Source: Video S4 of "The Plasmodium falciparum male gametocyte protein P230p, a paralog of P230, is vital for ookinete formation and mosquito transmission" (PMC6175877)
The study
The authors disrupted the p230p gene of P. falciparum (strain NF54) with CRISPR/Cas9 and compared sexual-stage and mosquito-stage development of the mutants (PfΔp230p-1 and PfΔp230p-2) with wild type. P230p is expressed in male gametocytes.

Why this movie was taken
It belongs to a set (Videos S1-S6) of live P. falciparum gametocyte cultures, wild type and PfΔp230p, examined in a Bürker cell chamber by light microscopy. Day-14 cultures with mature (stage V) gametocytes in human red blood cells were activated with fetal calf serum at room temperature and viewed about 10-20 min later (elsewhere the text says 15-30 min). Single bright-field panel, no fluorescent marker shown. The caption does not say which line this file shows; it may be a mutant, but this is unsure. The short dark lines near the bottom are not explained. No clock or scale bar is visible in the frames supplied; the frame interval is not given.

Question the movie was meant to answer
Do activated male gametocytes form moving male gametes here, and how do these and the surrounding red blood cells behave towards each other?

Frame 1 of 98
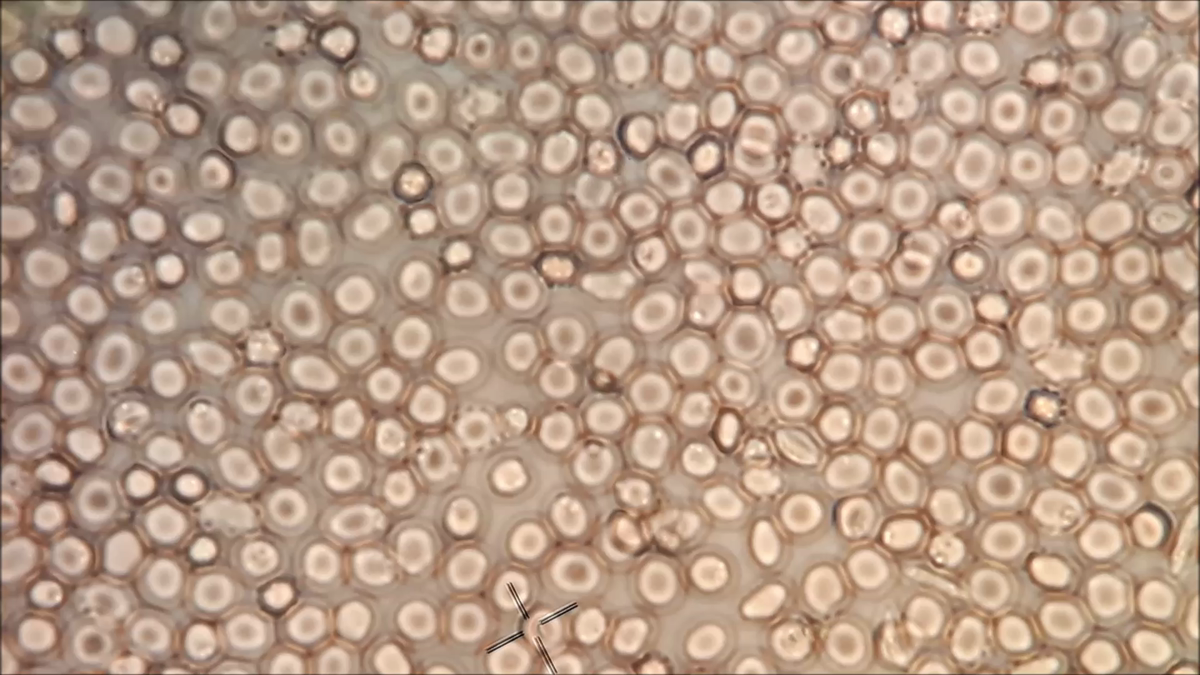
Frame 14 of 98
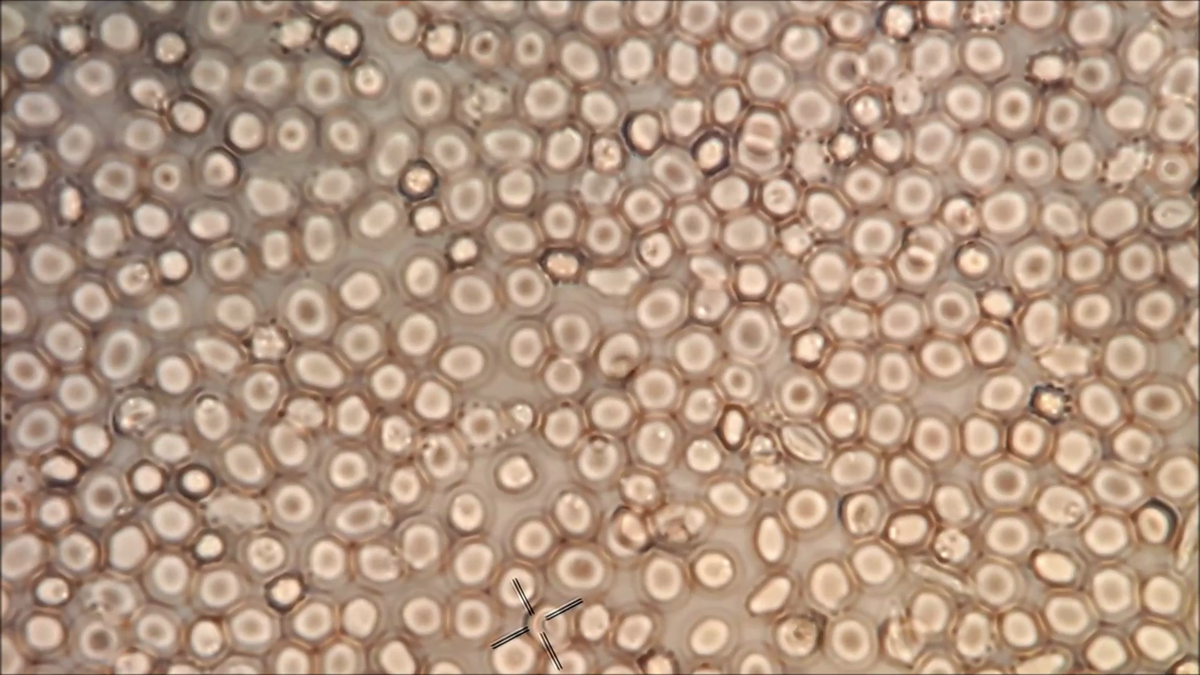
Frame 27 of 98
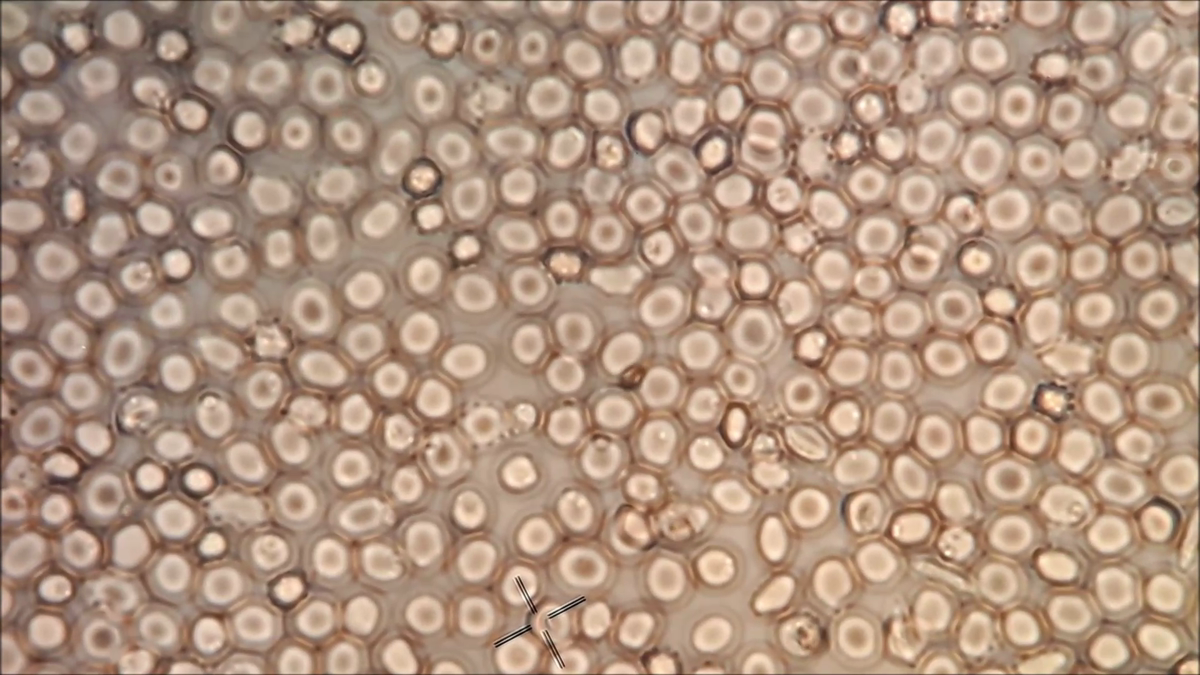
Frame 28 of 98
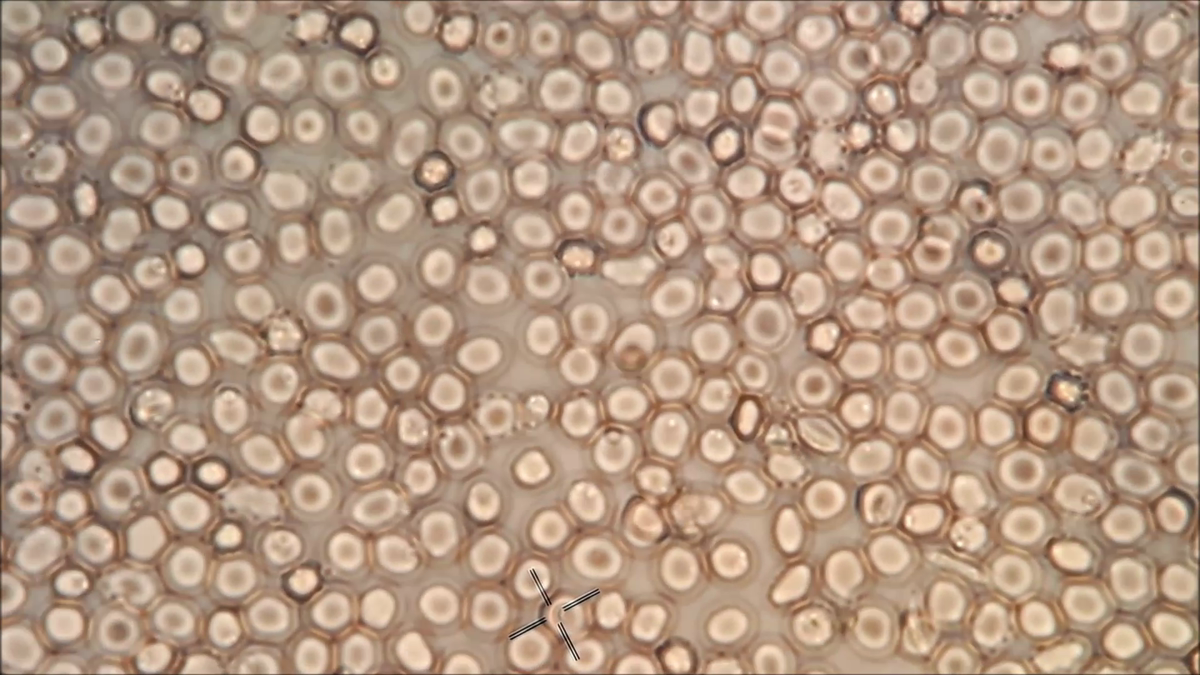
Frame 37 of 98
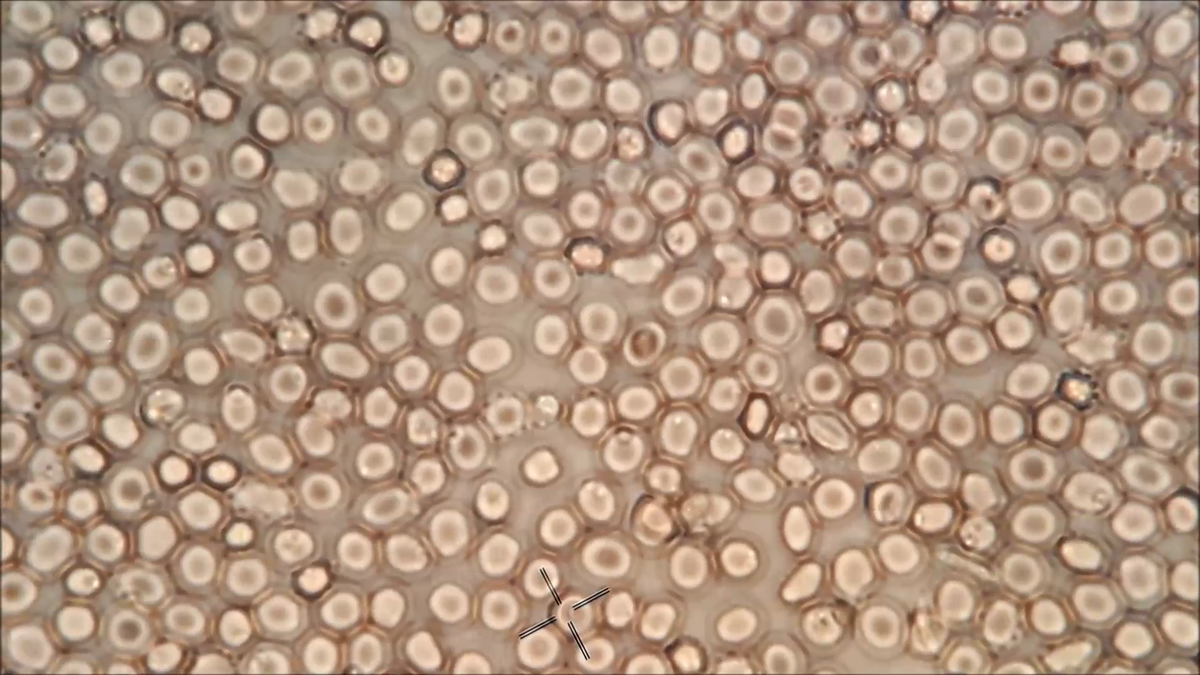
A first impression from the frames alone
Two self-moving bodies repeatedly touch erythrocytes but gather none. Frames: both bodies turn, change outline and move between gaps and red-cell faces in both takes, while the erythrocytes they touch keep their neighbours and are not visibly towed. Known from other work: wild-type P. falciparum male gametes usually stick to red cells and form exflagellation centres, and gametes lacking the related P230 fail to attach. Inference: motility and adhesion are uncoupled here. This would fit a P230p adhesion defect, but the line is not named, no flagellum is resolved, and two bodies are a small sample.

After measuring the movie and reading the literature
Malaria males writhe but gather no red cells
In this film two of two clearly moving malaria bodies, probably male cells, roll over and between human red blood cells for the whole clip without pulling any into a clump, which matches the mutant defect the authors themselves report.

When the malaria parasite Plasmodium falciparum is activated as in a mosquito gut, its male cells burst into beating gametes that normally stick to nearby red cells and drag them into clumps called exflagellation centres. The first reader saw two moving bodies in Video S4 that touched red cells but collected none.

First, what cannot be tested: the film is unlabelled, no flagellum is resolved and focal height is unknown. Male identity, mutant line and lost adhesion are therefore inferred.

The observation holds for 2 of 2 named bodies. The file is one field in two takes, cut between frames 27 and 28. After removing camera drift, the two bodies are the strongest sites of change among the cells in both takes. Body A turns, crosses the face of one red cell and moves to the next. Body B shuttles between a speckled cell and the gap beside it. In frames 1, 27, 30 and 98 the surrounding cells keep the same neighbours. The tracker does see towing elsewhere: at two clusters in Video S2, 16 of 16 cells move 1.9-5.4 px rms against a median of 0.65, though a third cluster is weaker.

Some measurements go the other way. One cell near B turns and is at the 96th-99th percentile of movement, and one below the third site reaches a net 3.5 px. Parts of A's two contact cells are hidden by A. Small nudges are thus possible, and 'gathers none' is not the same as 'binds none'. The third, weaker site near (690,540) may hold one or two cells but does not grow.

Across the five other movies opened, S1 and S2 have clusters. S5 and S6 show lone moving bodies without clusters, and S3 shows small moving spots without clusters at low magnification.

The best reading is exflagellating PfΔp230p males that move without gathering red cells, about 85%. Wild-type males filmed too early, bodies above the layer and debris are less likely.

This is not new. The source paper states it in its abstract, cites Videos S1-S6 for it, arrows such bodies in Fig 2c and scores it in Table 1. The supplement shows only that P. berghei mutants do form centres. Loss of the related P230 gives the same defect. The one extra, brief contact with single cells, is explained as well by crowding. The finding is real, reasonably interpreted, and already the paper's own result.

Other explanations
1. Wild-type males before clusters form, or the few that never form them (paper: over 90% do). For: unnamed line, short film, site C could be an early cluster. Against: S3-S6 lack clusters while S1-S2 have them. About 8%.

2. Bodies above the layer, so unable to touch cells. For: both lie over cell faces in some frames (A 29-45, B 21-27). Against: both also sit among the cells in the gaps (A 1-5, 51-68; B 57-72), and a cell near B turns. Height was not measured. About 4%.

3. Debris moved by diffusion or flow. Against: nearby ghosts and granules stay still while A and B turn and change outline. About 2%.

4. Registration, focus or splice artefact. Against: signal is local and in both takes. Under 1%.

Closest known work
PMC6175877 (source, opened): same phenotype, same video set, a main result. Nothing is left as new except frame-level detail from one unassigned film. PMC13196769 (opened, passages): gametes lacking Pfs230 cannot bind red cells; same phenotype, related gene. PMC9788556 (opened, passages): cites Eksi 2006 for Pfs230-deficient males not binding red cells, and shows Pfs230 nanobodies reducing exflagellation centres; antibody block instead of p230p loss. Eksi 2006 itself was not found in the open collection. PMC8853644 (live imaging of microgametogenesis) was seen in search only.

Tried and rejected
The 3.7 px rms of cell (678,367) was rejected as towing because A covers it (cell in place at frame 98). Automatic tracking of B was rejected. Cell displacement in S5 (6 cells, 0.9-1.8 px, background 95th percentile 2.1) fits no towing; in S6 3 of 4 templates near the body exceed background (3.0-4.8 px, 95th percentile 1.9), partly because the body is itself a template, so S6 neither supports nor excludes nudging. Clusters in S1 and S2 were judged by eye. Fig 2c panels were not matched to individual movies.

